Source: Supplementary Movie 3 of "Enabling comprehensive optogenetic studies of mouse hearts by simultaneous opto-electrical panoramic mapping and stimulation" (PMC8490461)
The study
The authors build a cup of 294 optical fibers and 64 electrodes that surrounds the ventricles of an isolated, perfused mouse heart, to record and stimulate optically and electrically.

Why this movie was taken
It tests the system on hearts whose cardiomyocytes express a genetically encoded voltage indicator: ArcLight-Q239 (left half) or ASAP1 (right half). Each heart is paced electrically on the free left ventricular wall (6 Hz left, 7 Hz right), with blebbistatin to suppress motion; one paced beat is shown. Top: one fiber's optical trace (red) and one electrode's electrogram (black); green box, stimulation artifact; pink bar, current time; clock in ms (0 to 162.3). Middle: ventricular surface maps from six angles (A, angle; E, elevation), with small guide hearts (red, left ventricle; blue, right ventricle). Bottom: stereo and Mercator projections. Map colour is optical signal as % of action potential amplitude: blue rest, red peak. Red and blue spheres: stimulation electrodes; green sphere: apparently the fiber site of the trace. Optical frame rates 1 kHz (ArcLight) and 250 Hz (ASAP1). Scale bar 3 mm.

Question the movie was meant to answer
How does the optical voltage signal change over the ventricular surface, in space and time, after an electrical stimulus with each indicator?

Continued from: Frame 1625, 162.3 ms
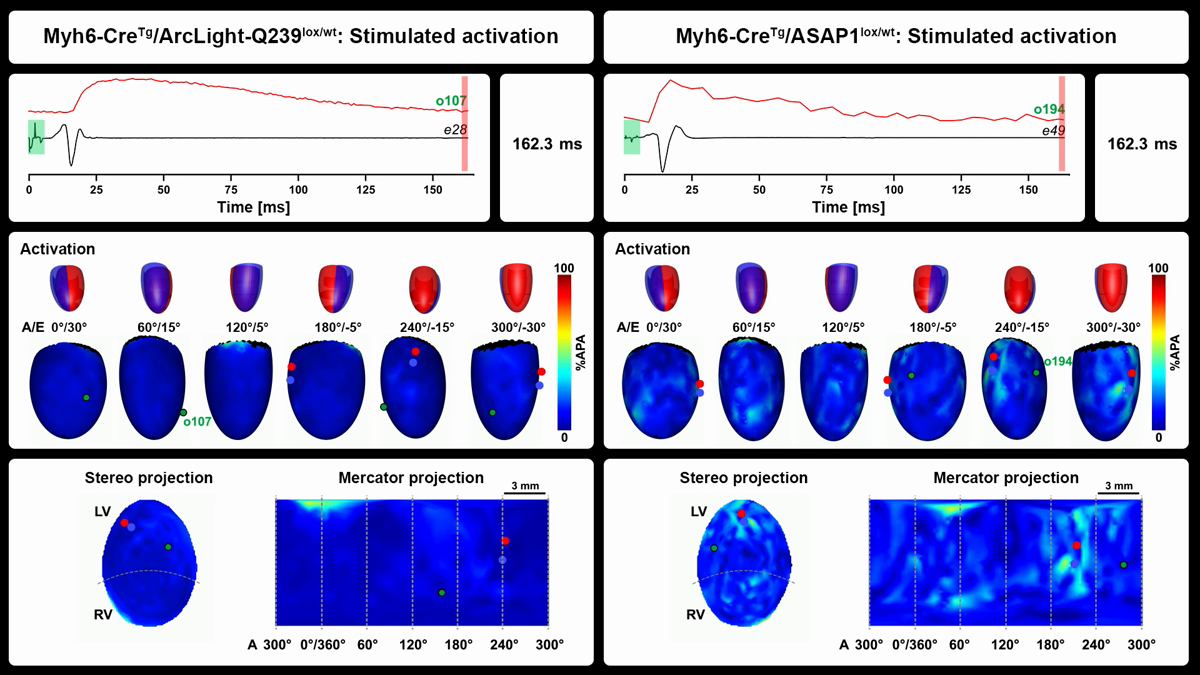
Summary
In each heart, a left ventricular stimulus captures nearby cardiomyocytes. Their sodium current presumably recruits neighbours through gap junctions until fronts close on the right ventricle, and potassium efflux then restores rest. These mechanisms come from other work; the maps show indicator signal.

In the ASAP1 heart, a focus appears by 5–6 ms and nears peak by 9.3 ms. The left ventricle is almost fully depolarized at 17.1 ms, and the last right ventricular strip follows by about 21.5 ms. Typical signal falls to 73% by 30.9 ms, then more slowly to about 50% at 61 ms, 24% at 92.4 ms and 14% by 133 ms.

The ArcLight heart rises faintly just before 9.3 ms and clearly by 13.5 ms. Signal covers nearly all muscle by 28.5–30.9 ms, peaks broadly around 36–42 ms, halves around 92.4 ms and returns to baseline by 133–162 ms. Its optical upstroke trails the local electrogram, so indicator lag probably stretches both phases; in cultured cells ArcLight's fast components take about 10 ms on and 20 ms off (PMC3842285).

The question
The movie answers partly. It clearly shows depolarization starting at the paced left ventricle and reaching the right ventricle late with both indicators (9.3–21.5 ms for ASAP1, 13.5–30.9 ms for ArcLight). ArcLight gives smooth fronts but a slow rise, late peak and long decay. ASAP1 rises and falls sooner, but patchy signal and 4 ms sampling hide fine detail: the whole right ventricular strip fires between two samples.

Recovery is less certain. ArcLight shows regional gradients (72.0–112.8 ms) that follow activation order only around the electrodes. ASAP1 shows no sharp front, but its left ventricle leads by 2–6 points from about 37 to 93 ms and crosses half amplitude some 7 ms before the right, close to the activation delay. Different hearts, pacing rates and frame rates prevent assigning every difference to the indicators, and one beat gives no measure of repeatability.

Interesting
1. At 19.2 ms, the ArcLight heart has a patch of signal beside the plotted site that rises as early as muscle nearer the electrodes. Excitation may be surfacing from deeper muscle or Purkinje fibres, though the patch stands only about 5 points above its surroundings and uneven normalization is possible. Confidence is low. Endocardial mapping, or repeating after chemical Purkinje ablation, would test it.

2. ASAP1 signal falls fast, slows to a shoulder between about 36 and 61 ms (68% to 50%), then quickens. Mouse action potentials have a large early repolarization and no true plateau (PMC7953022), and a dye-stained heart in the same study, in sinus rhythm, also falls fast then slowly. Fast transient outward current followed by sodium–calcium exchange could produce this. The early fall is moderately secure, the later quickening less so; indicator kinetics may contribute. Microelectrode recordings, with 4-aminopyridine or exchanger block, would separate these.

3. ArcLight's late-rising basal pocket, just left of the ventricular border (30.9 ms), overlaps the region still high at 92.4 ms, while muscle just across the border rises late yet recovers early. Late rise and late recovery together suggest locally delayed or slower signal; edge artifact remains possible. Confidence is low. Moving the pacing site, repositioning the fibers and averaging beats would show whether the delay belongs to the muscle.

